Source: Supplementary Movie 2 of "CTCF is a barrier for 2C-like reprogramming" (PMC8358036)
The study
Cultures of mouse embryonic stem cells (ESC) contain a rare, transient population (about 1-2%) resembling cells of the 2-cell embryo, called 2C-like cells. The authors study what controls entry into this state and how cells in it behave, using live imaging, flow cytometry and sequencing.

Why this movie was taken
Other experiments force the state by switching on the transcription factor DUX. This movie is the unforced counterpart: wild-type ESC with no inducer. Green is H2B-GFP, a histone label marking nuclei and chromatin; it was delivered by lentivirus. Red is turboRFP driven by a MERVL retroviral promoter (LTR-RFP), which reports the 2C-like state. Single panel, spinning disk or laser scanning confocal, 20x objective. The methods give an image every 15 or 20 min for 43-48 h; which interval applies here is not stated, and no clock is visible in the frames seen. A scale bar is drawn but its length is not given.

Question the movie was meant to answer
In an undisturbed culture, what happens over time to cells that are or become red, compared with cells that stay non-red?

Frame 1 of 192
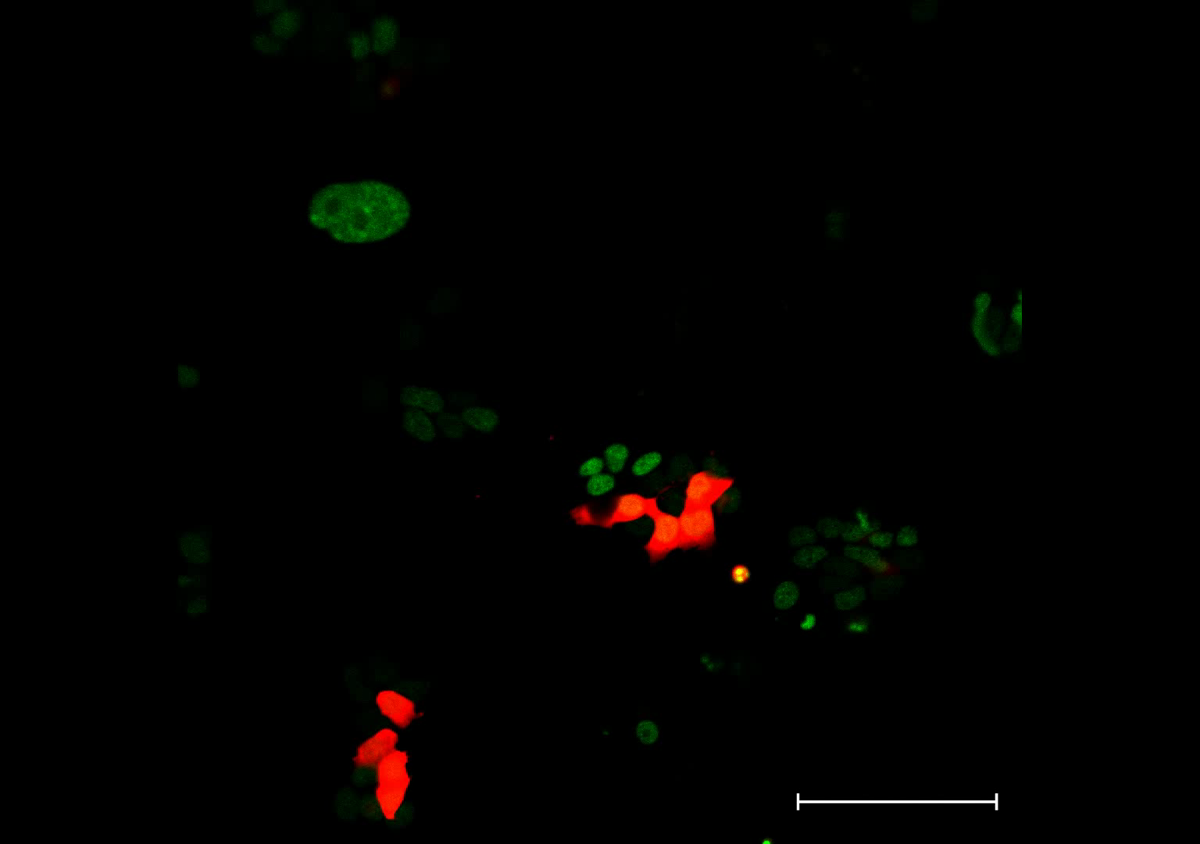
Mouse embryonic stem cells grow here as small colonies, and within two of them some cells have already entered the 2C-like state without any inducer. In such cultures, most cells keep MERVL retroviral elements silent, but a rare few transiently reactivate them, often downstream of DUX, along with other genes of the 2-cell embryo. The LTR-RFP reporter reads out that promoter activity. TurboRFP fills whole cells and probably outlasts transcription, so loss of signal would lag behind exit from the state.

About four reporter-positive cells touch one another in the central colony, and three or four more lie in the lower colony, beside negative neighbours. They could be sisters that inherited the state or neighbours that switched on separately; one frame cannot say. Their share exceeds the usual 1-2%, so the field was probably chosen for them. H2B-GFP varies between nuclei, as expected from lentiviral delivery, and is not a readout of state.

The compact double-positive body near the central colony is probably a dying cell with condensed chromatin, while the very large nucleus apart from the colonies suggests a feeder or differentiated cell. The movie can now test whether positive cells divide, revert or die differently from negative ones.

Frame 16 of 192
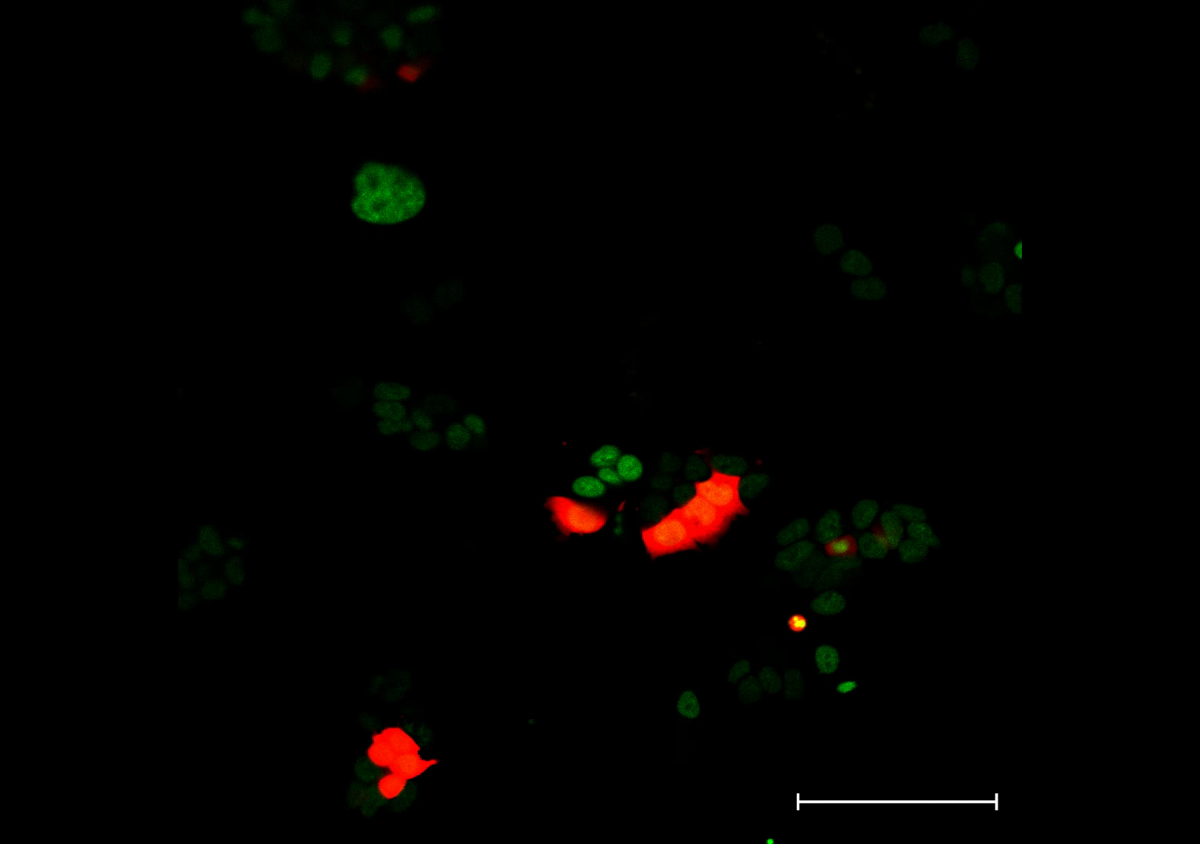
The negative cells keep cycling through this interval of roughly 4-5 h, while the strongly positive cells stay in the 2C-like state without visibly dividing. In the negative colony left of the central one, H2B-GFP shows condensed mitotic chromatin early and again later, and nuclei rise from about five to eight. The central positive group still has four nuclei. Slower cycling or a checkpoint delay could explain this, but the interval is too short to tell, since ESC cycles generally last half a day or more.

The positive cells remain motile: one central cell stretches, shifts its nucleus to the far end and retracts from the others, while those in the lower colony gather into a compact cluster. Contact between positive cells is therefore not fixed.

Single cells in the upper and right-hand colonies gain LTR-RFP from a weak start, probably activating MERVL locally, though focus may contribute. The small double-positive body stays condensed and drifts, supporting a dead or dying cell.

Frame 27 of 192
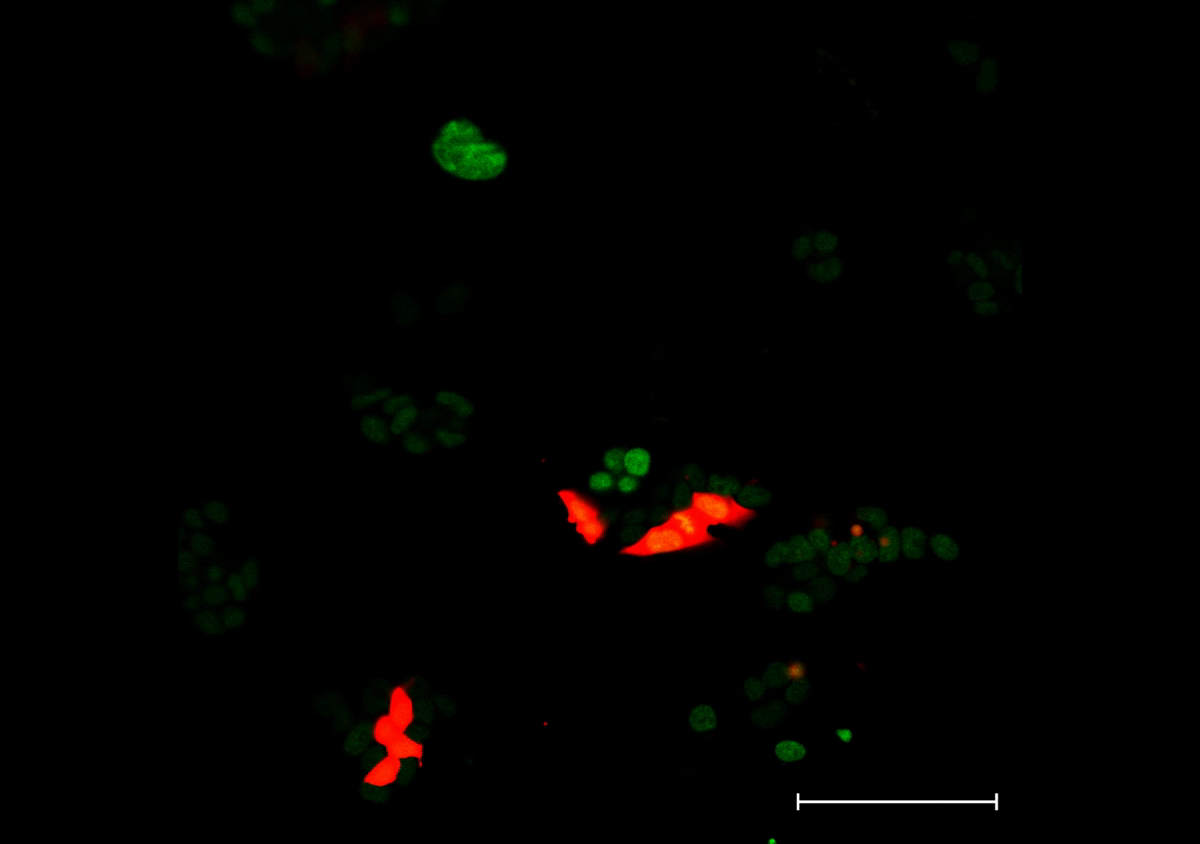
Strongly positive 2C-like cells can enter mitosis, so the earlier lack of division was not a stable arrest. The detached central cell rounds up, its H2B-labelled chromatin condenses, and a second reporter-positive body appears beside it. It ends as a two-lobed pair, probably two daughters that kept LTR-RFP, although ragged edges and a shift in focus leave abnormal division or early damage possible. Later, chromatin in the middle of the three joined cells condenses into an irregular clump, consistent with prometaphase, and remains so at the end. Whether it segregates normally is not yet visible.

In the right-hand colony, the weakly positive cells give way to small, round, double-positive bodies, suggesting apoptosis soon after weak activation. The gain I described there may therefore have been short-lived or stress-related. Its negative neighbours persist, and a negative cell in the far-right colony appears to pass through anaphase.

The lower positive cells stay bright and undivided, rearranging from a cluster into a chain.

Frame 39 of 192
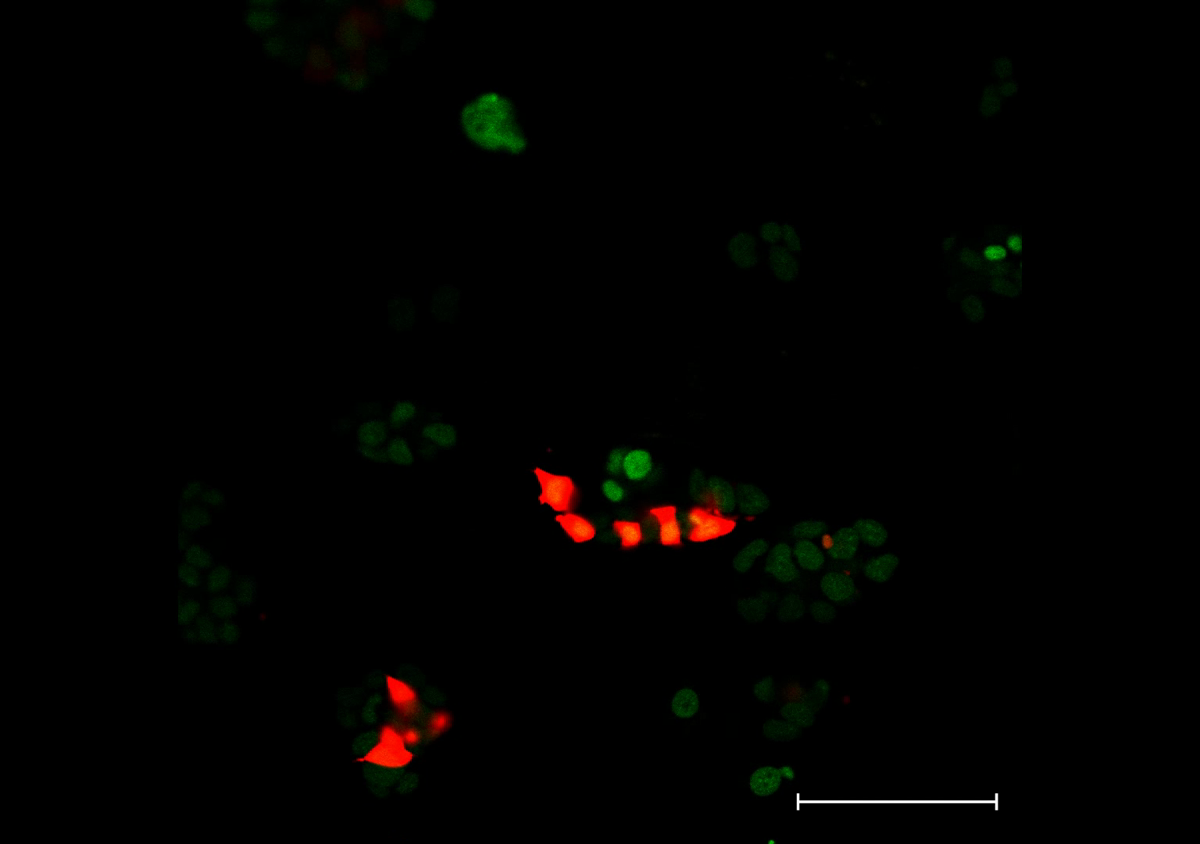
The central 2C-like cells are dividing while keeping LTR-RFP high, so MERVL-reporter activity is compatible with repeated entry into mitosis. The detached pair separates into two intact cells, each with a smooth interphase nucleus, which makes the early damage I considered unlikely. The cell condensed at the last note returns to one compact nucleus beside its right-hand neighbour, but I cannot identify the other daughter. Both of its neighbours then enter mitosis together, 2-3 h after it, going from interphase to metaphase plates within one to two frames. The left-hand plate separates promptly, giving two positive cells; the right-hand one is held for about three frames and is only leaving metaphase at the end. Such close timing suggests the cells are recent relatives, though that is a guess. Daughters may simply carry over stable turboRFP, so signal alone does not prove continuing transcription.

The lower positive cells fare differently: the chain breaks up and small rounded reporter-positive bodies appear beside it, probably fragments of a dying cell, although saturated LTR-RFP hides the chromatin. Negative cells also keep cycling, with condensed mitotic chromatin in the right-hand colony.

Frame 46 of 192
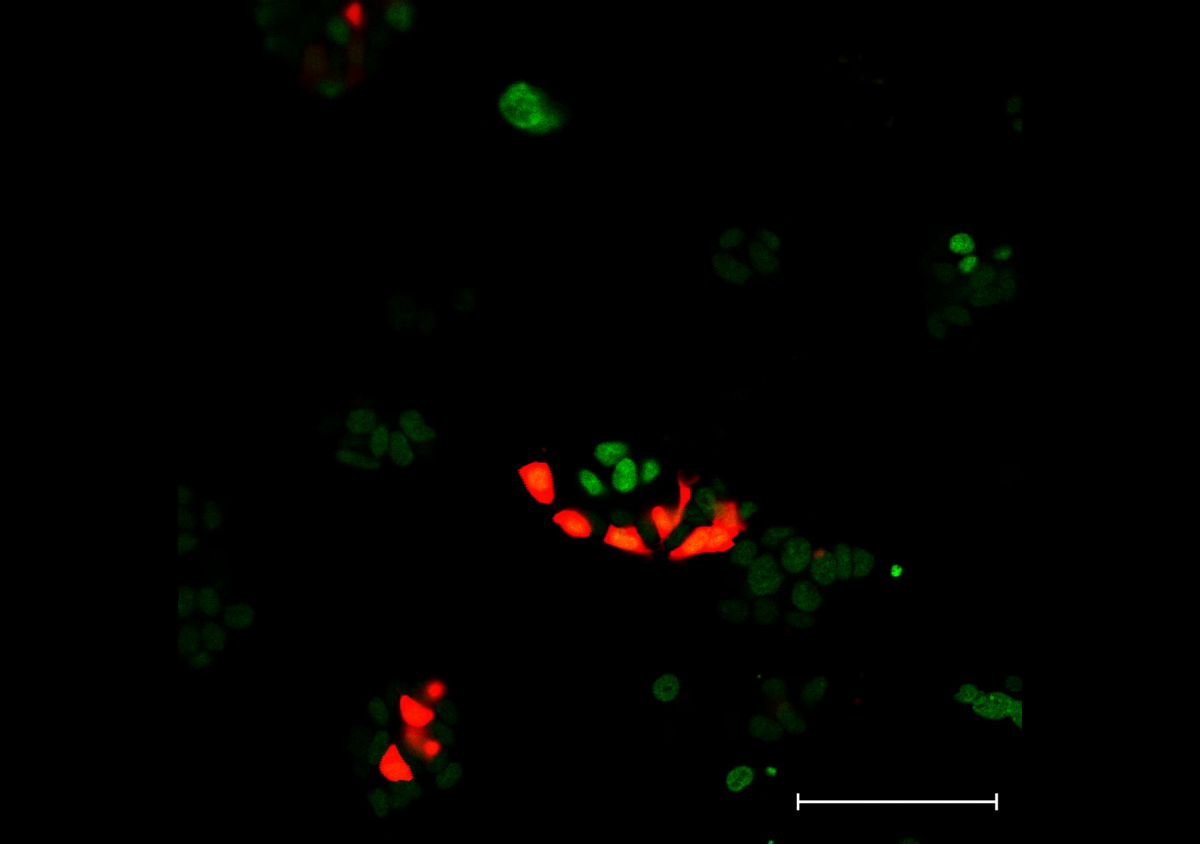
The central 2C-like cells have come out of their run of mitoses into interphase, and they spread and move without losing LTR-RFP. Over about 2 h their chromatin stays evenly spread in smooth nuclei, supporting viable daughters. One cell draws out a long process beside the negative cells while its nucleus-containing body stays behind, and the formerly detached pair touches and parts again. This is probably actin-driven crawling with changing adhesion, not a directed response.

In the upper colony, one compact body's LTR-RFP rises from dim to strong within roughly an hour. Its edges sharpen as it brightens, so a reporter-filled cell coming into focus is likelier than MERVL activation, which would also have to wait for turboRFP to accumulate and mature.

The rounded positive bodies in the lower colony persist without breaking up further, so some may be rounded cells instead of fragments. A compact, H2B-bright, reporter-negative body drifts along the right-hand colony, probably apoptotic chromatin, suggesting that death is not confined to positive cells.

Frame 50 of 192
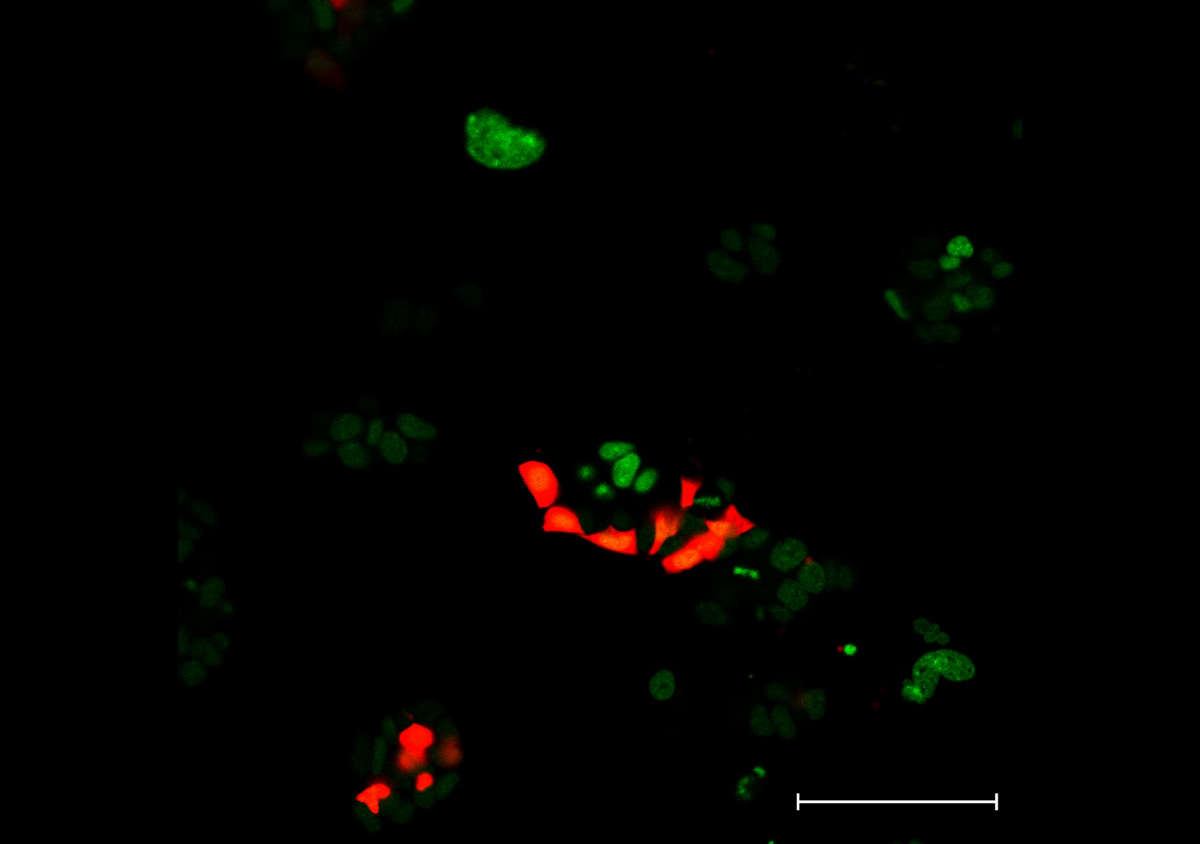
Negative ESC now supply the visible divisions, while the central 2C-like cells stay in interphase with smooth nuclei and strong LTR-RFP after their recent mitoses. In the H2B-bright negative cluster, one cell goes from interphase to condensed chromatin threads, then a plate, then two separate masses within three frames, about 45-60 min, so its spindle checkpoint was satisfied promptly. A negative cell among the positive ones condenses and forms a plate, and another plate appears in the adjoining colony. Being out of phase with their positive neighbours is expected of unsynchronised cells and does not show slower 2C-like cycling.

The process I described on one positive cell now looks separate from the body below, but the piece holds no H2B-labelled nucleus. It is probably the swollen leading end of one crawling cell, still joined out of plane.

An H2B-bright negative cell near the bottom loses its oval nucleus within a frame, and its chromatin stays in scattered clumps. This fits nuclear envelope breakdown followed by a held-up prometaphase; apoptosis cannot be excluded. A compact H2B-bright body lay beside the cell beforehand. The lower positive cells change shape but show no clear division or new death.

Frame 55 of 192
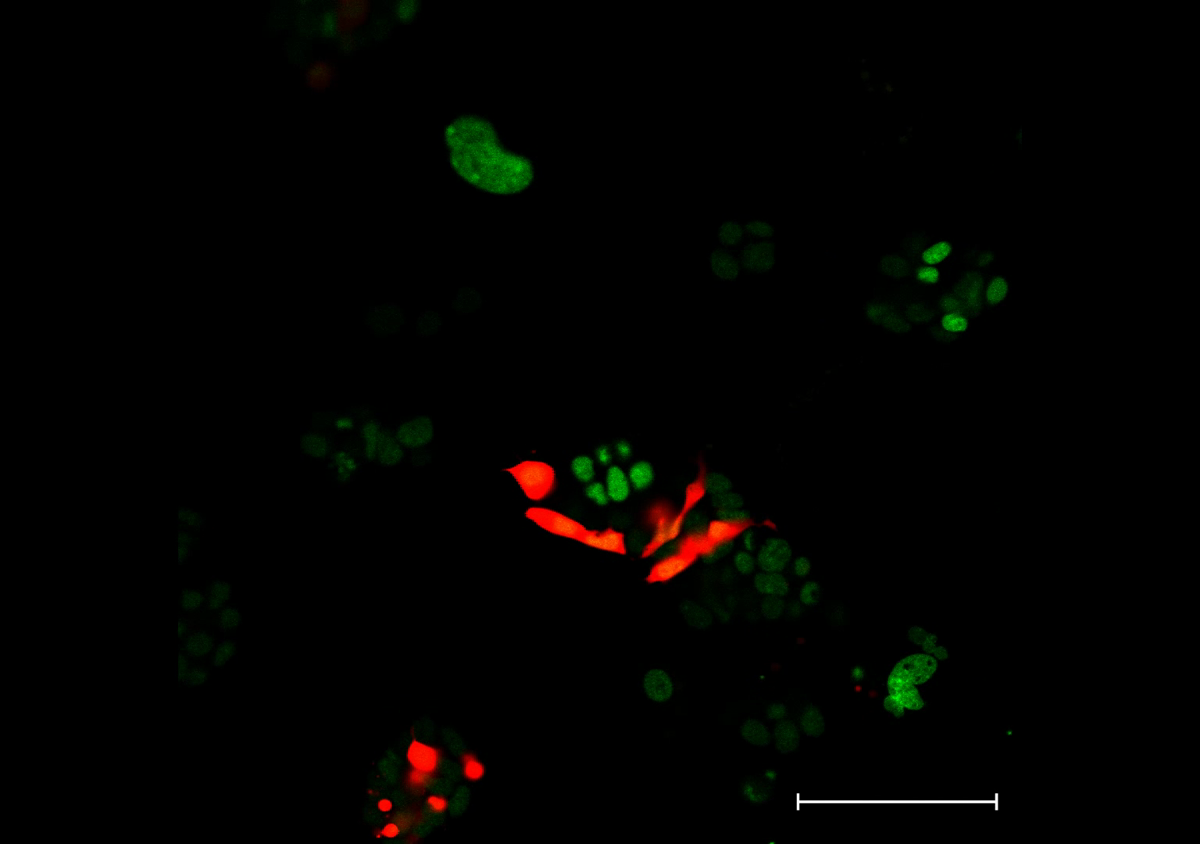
A 2C-like cell in the lower colony breaks apart, the clearest death of a strongly positive cell so far. It goes from an irregular, spread shape to a cluster of small reporter-filled bodies within one frame (15-20 min), and the pieces then round up and stay separate. Such abrupt blebbing fits apoptosis, though saturated LTR-RFP hides the chromatin. Its sharply outlined neighbour probably just moved into focus.

The central 2C-like cells instead remain bright, in interphase and motile. Two stay in contact end to end as they elongate, and the nucleus-free leading piece of another lengthens back to its cell body, whose nucleus stretches toward it, as expected of a single crawling cell. Death is therefore not a uniform or immediate outcome of the state.

Negative cells complete their divisions. The two plates give way to paired nuclei, and the bright cluster's new daughters enlarge as their chromatin decondenses. Another cell there goes from interphase through condensation to two masses in two frames, while the left colony enters new mitoses. The clumped cell near the bottom has now stayed condensed for 2 h or more and briefly gathers its chromatin into a bar, which favours a prolonged mitosis over apoptosis.

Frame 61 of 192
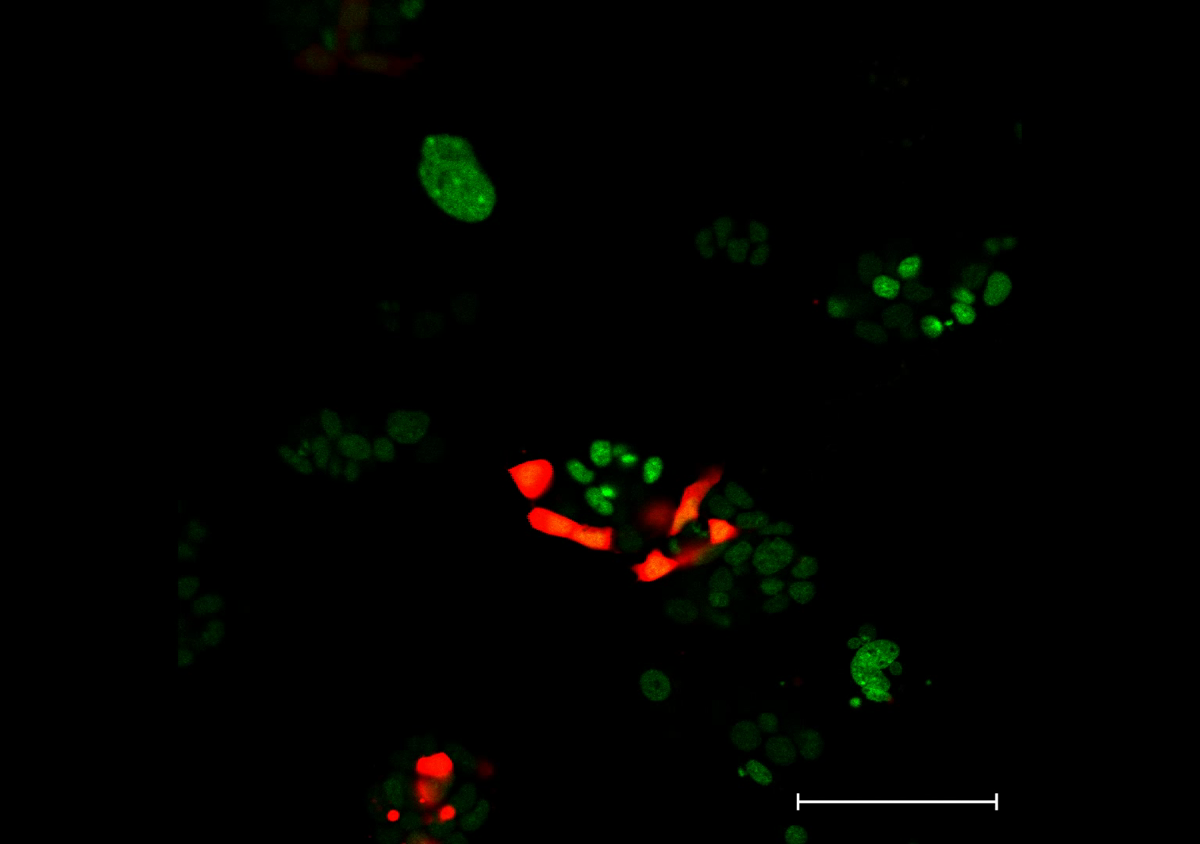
The negative ESC carry this interval's clear divisions, while no strongly positive cell visibly divides. In the H2B-bright cluster, one cell condenses its chromatin and forms a compact plate. As it does so, the large cell beside it goes from threads to plate to two separated masses over three consecutive frames (30-40 min). A cell in the adjoining colony also aligns and separates its chromatin.

The clumped cell near the bottom completes its mitosis: about 2.5-3.3 h after its nucleus broke down, its chromatin resolves into two masses that rebuild rounded nuclei. The division was prolonged but productive, perhaps held by the spindle checkpoint. A small H2B fragment beside one nucleus could be missegregated chromatin, or the compact body that had lain beside the cell since before mitosis.

The central 2C-like cells remain bright and interphase-like, and one adjoining pair draws into two bodies linked by a dim bridge as they move. In the lower colony, a positive cell blebs, rounds and stays spherical for about an hour before dimming abruptly. This is probably dying or detachment out of focus, not reversion, because turboRFP would fade slowly.

